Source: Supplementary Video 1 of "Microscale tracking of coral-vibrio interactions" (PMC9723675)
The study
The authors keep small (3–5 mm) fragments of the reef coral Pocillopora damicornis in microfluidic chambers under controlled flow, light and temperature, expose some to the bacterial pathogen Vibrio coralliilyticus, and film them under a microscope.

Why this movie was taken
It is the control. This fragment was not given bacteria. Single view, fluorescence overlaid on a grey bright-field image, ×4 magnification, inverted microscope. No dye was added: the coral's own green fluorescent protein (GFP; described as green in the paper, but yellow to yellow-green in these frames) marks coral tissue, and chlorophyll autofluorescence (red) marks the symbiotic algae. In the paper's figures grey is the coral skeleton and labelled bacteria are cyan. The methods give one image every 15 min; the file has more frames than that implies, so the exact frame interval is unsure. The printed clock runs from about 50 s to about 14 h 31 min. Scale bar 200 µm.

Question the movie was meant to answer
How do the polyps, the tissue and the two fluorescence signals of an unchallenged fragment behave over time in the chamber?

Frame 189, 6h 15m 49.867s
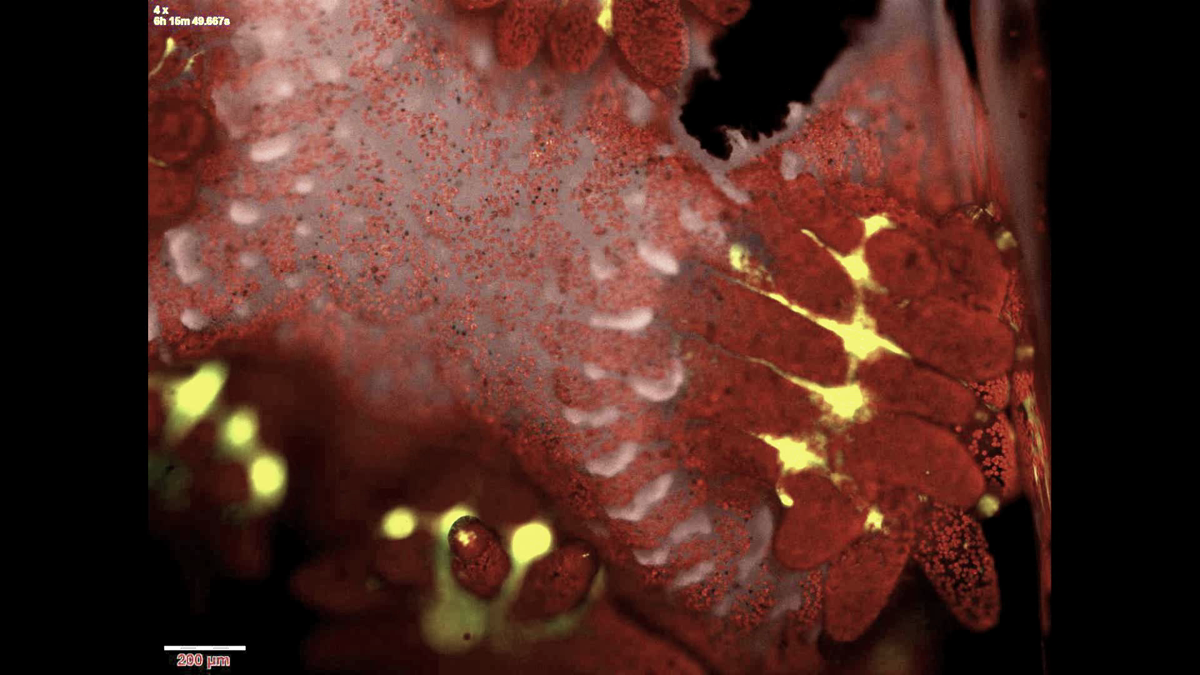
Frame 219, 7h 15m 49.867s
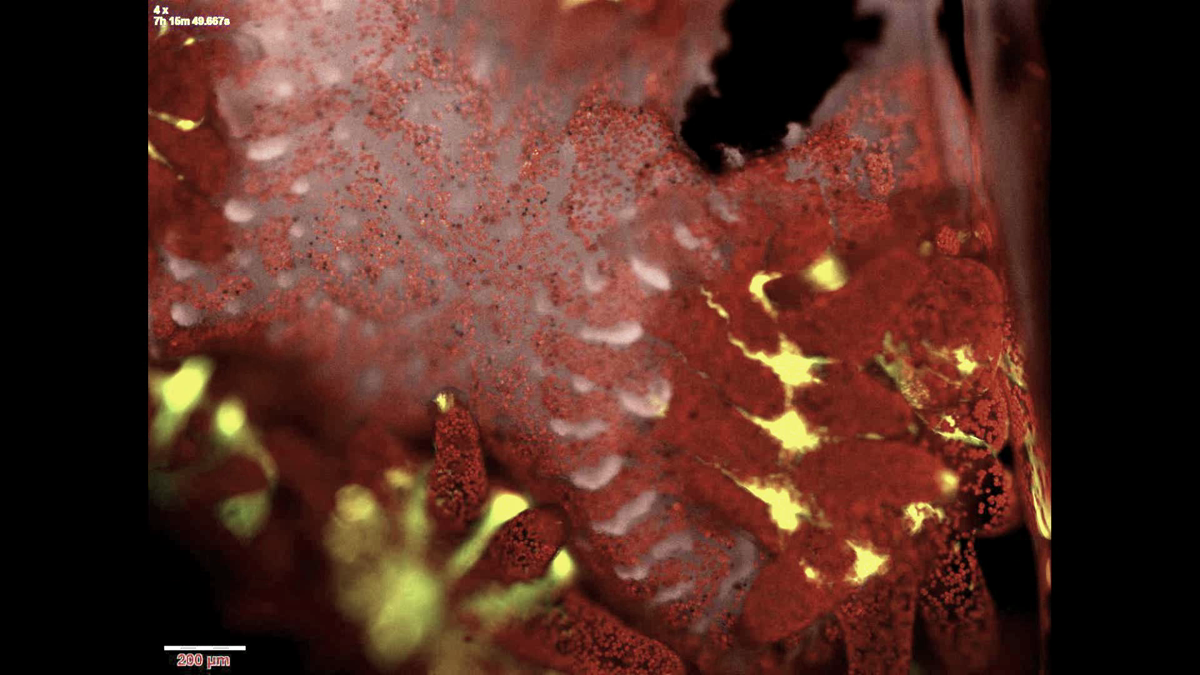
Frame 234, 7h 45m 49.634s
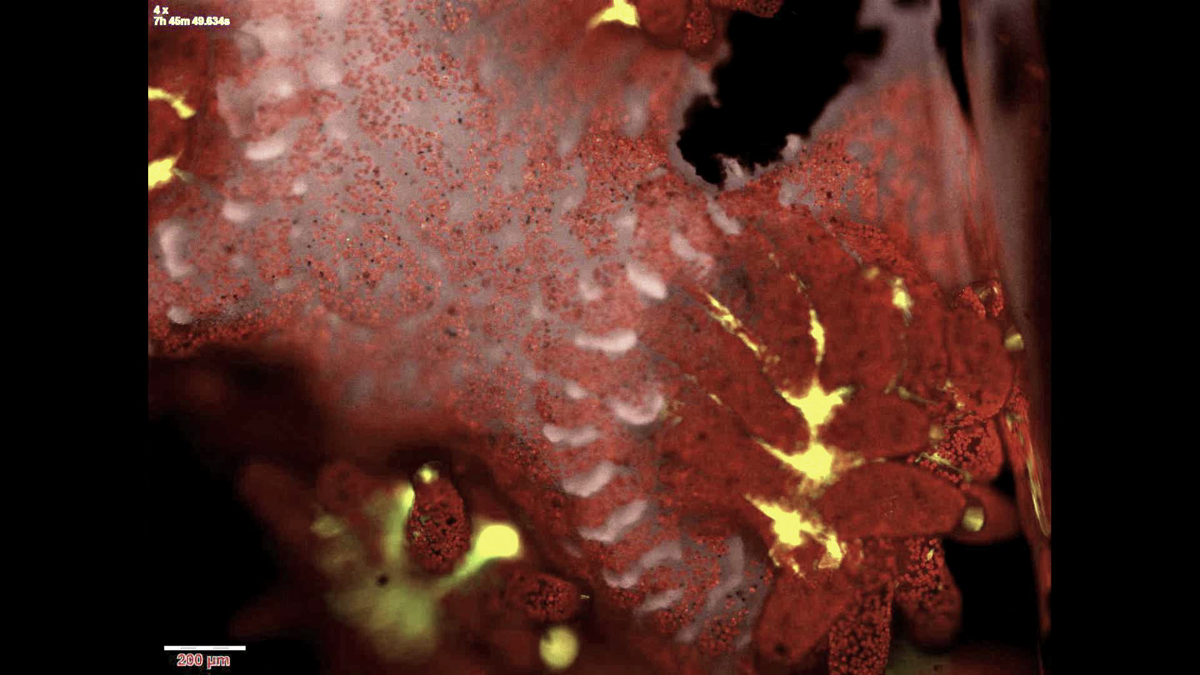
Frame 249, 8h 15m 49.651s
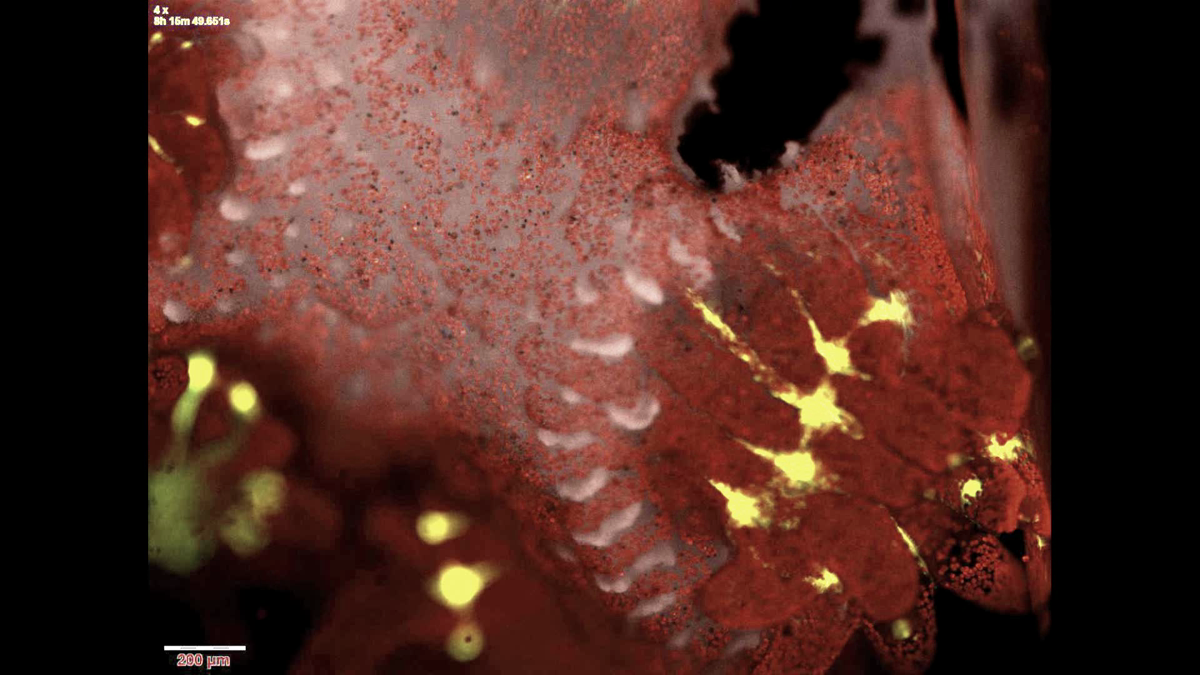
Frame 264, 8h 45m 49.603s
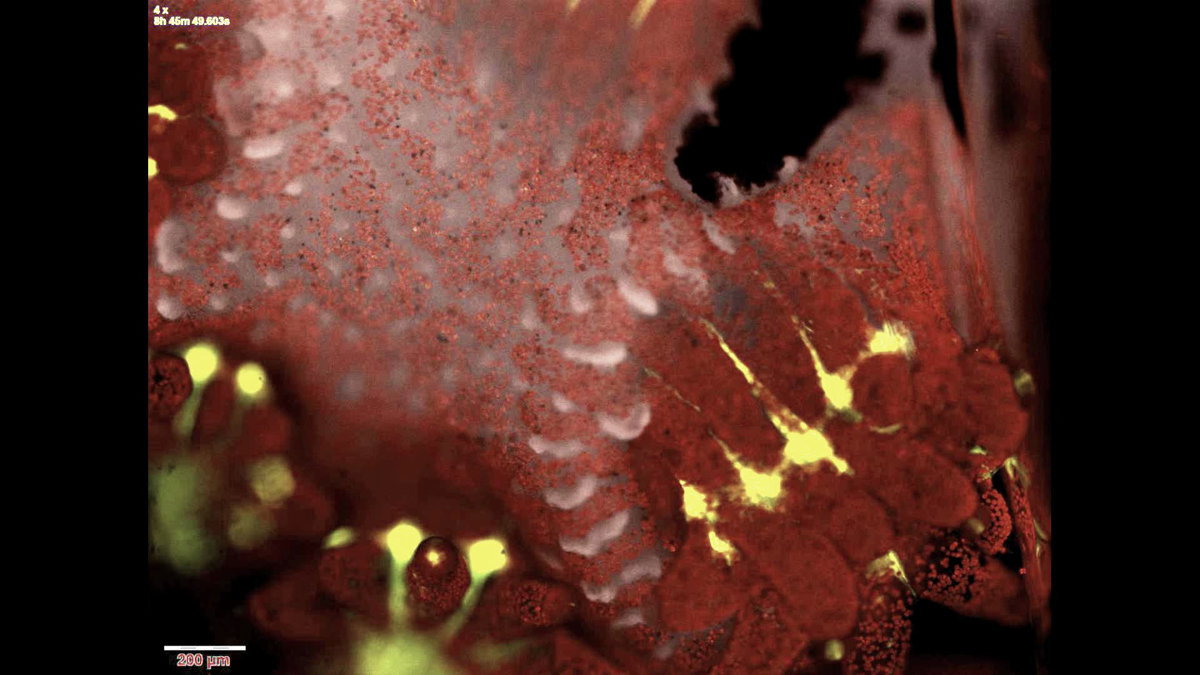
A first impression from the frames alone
The inflating edge polyp may push the whole fragment away from the chamber wall. Seen: the skeleton holds still for about 6 h. It then turns slowly until about 11 h. The turn begins around 6 h 15 min to 7 h 15 min, when the edge polyp first swells fully and its tentacles crowd against the structure beside the fragment. Skeletal projections at its base move away from that structure. Established: polyps are seawater-filled hydrostats that can exert pressure. Inference: repeated inflation against a wall could lever a loose millimetre-sized fragment. This would make the rotation a result of polyp behaviour and a record of pushing. Flow, settling of the fragment or drift of the chamber could give the same timing.

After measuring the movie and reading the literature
Coral fragment turns as a reflecting boundary closes in
One coral fragment stayed still for six hours and then turned about 12 degrees in five hours, starting as its edge polyp swelled; but a mirror-like boundary had been closing in on it from the start, so this single event cannot show that the polyp did the pushing.

Cause cannot be settled from this film. It holds one fragment, one turn and one onset; there is no dead or relaxed control; and the step-by-step test was null for both main candidates.

The movement itself is real. Ten skeletal landmarks in the 59 distinct images show no rotation until 6.0 h (0 of 23 steps above 0.1 deg). A 1.4 deg step follows, then an uneven turn (17 of 20 steps) to about 12.5 deg at 11 h, after which the fragment stays put. Constant scale and sharpness, a rotation centre about 1.8 mm from the fragment's right edge, and a second tracker exclude zoom, focus and drift.

The first reader treated the structure beside the fragment as a fixed wall. It is not fixed. It advances from the first half hour, covering about 170 um before the fragment moves at all, and then slows. It also reflects: tentacle tips appear in pairs across it, and spot patterns on its two sides match better within an image than in shuffled images (p = 0.005, though the correlation is only 0.21). A growing gas bubble or air-water surface in a warm, suction-fed silicone chamber fits this, but that identity is inference.

Two things converge near 6 h. The boundary's rim has met the fragment's right edge, and the edge polyp swells more than before, from about 5.75 h, just ahead of the first rotated image. The swollen polyp fills the gap, and below the upper lobe the skeleton retreats farther than the boundary advances. The polyp could be a cushion, a trigger or the motor.

Evidence against the polyp as motor: during the turn, step size has no relation to coverage, mouth position or their changes (n = 20, |rho| at most 0.27); equal swelling after 11 h turns nothing; retraction brings no clear recoil. Evidence against the boundary as motor: contact came one to two hours before movement; its steps do not predict rotation steps (rho -0.31, p 0.18); it slowed after 7.5 h while the turning rate held; and it kept creeping after the turn ended. Friction followed by slip could reconcile either, but was not measured.

No other movie is a proper control: movies 3 and 4 do not rotate and show no such boundary, and movie 2 could not be tracked. The paper prints the turned fragment in Fig. 1A without remark; its other figures add nothing on position. Inflation-driven movement is already reported in free-living mushroom corals.

I favour a chamber effect, perhaps helped by the polyp, at about 55%. A fragment beside a fixed wall in bubble-free water, filmed every few seconds, would decide.

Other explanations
1) Polyp inflation as the main motor (first reader's view), about 25%. For: swelling precedes the first rotated image by about 0.5 h (1 of 1 onset); swollen polyp and tentacles fill the gap; the edge retreats farther than the boundary advances; bare-edge contact at 5.5 h did not turn it. Against: at 6-11 h rotation steps show no relation to three coverage measures or mouth position, or their changes (|rho| at most 0.27, n = 20); equal swelling after 11 h (848 vs 847 px) gives no rotation; retraction at 11.75 h gives only -0.26 deg, within late tracking error. The proxies are crude and 15 min sampling misses fast pushes, so this is weak disproof.
2) Flow change or gravity settling, about 12%: flow was 2.6 ml/h. Needs an added event at 6 h; a boundary that redirects flow would belong here. Not measured.
3) Pushing by other polyps against the glass or an unseen wall, about 8%: they also expand around 6 h; no contact visible. Not measured.
4) Stage, camera, focus drift or repeated frames: excluded by rotation within a fixed field, constant scale and sharpness, and independent motion of boundary and skeleton.

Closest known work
Nearest opened: PMC11753679 (passages read). The free-living mushroom coral Cycloseris cyclolites moves by pulsed tissue inflation; it cites earlier proposals that mushroom corals push off surrounding surfaces and self-right by inflation. Same: soft-tissue inflation linked to movement of a whole skeleton. Different: solitary free-living coral, directed light response; here one cut colonial fragment beside a moving boundary. Left as new, only if the polyp were shown to be the motor: a polyp of a colonial branching coral turning a loose fragment. PMC7650622 (passages read): bubble invasion is pervasive in live-imaging perfusion chambers; no coral and no specimen rotation in those passages. Not opened, abstract openings only: PMC4785229 (coral-on-a-chip), PMC5910561 (P. damicornis microfluidics with Vibrio), PMC5645366 (free-living coralliths).

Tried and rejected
A colour-threshold polyp area also caught ordinary tissue and was discarded. Two landmarks (U1, L3) tracked poorly and were left out. The mouth proxy takes in all yellow spots, so tentacle tips may affect it. Before 6 h rotation and mouth position correlated (rho 0.50, p 0.013, n = 24), but over a range of only about 0.15 deg; it may reflect template bias and is not used as evidence of pushing. Late rotation versus mouth position (rho 0.46, p 0.09) vanished with near-polyp landmarks only (0.09), so no elastic recoil is claimed. The first automatic tracker ran out of memory; the rewritten one is used except for movie 2. An automatic rim-edge tracker jumped between edges and was not used; rim contact times come from viewing.

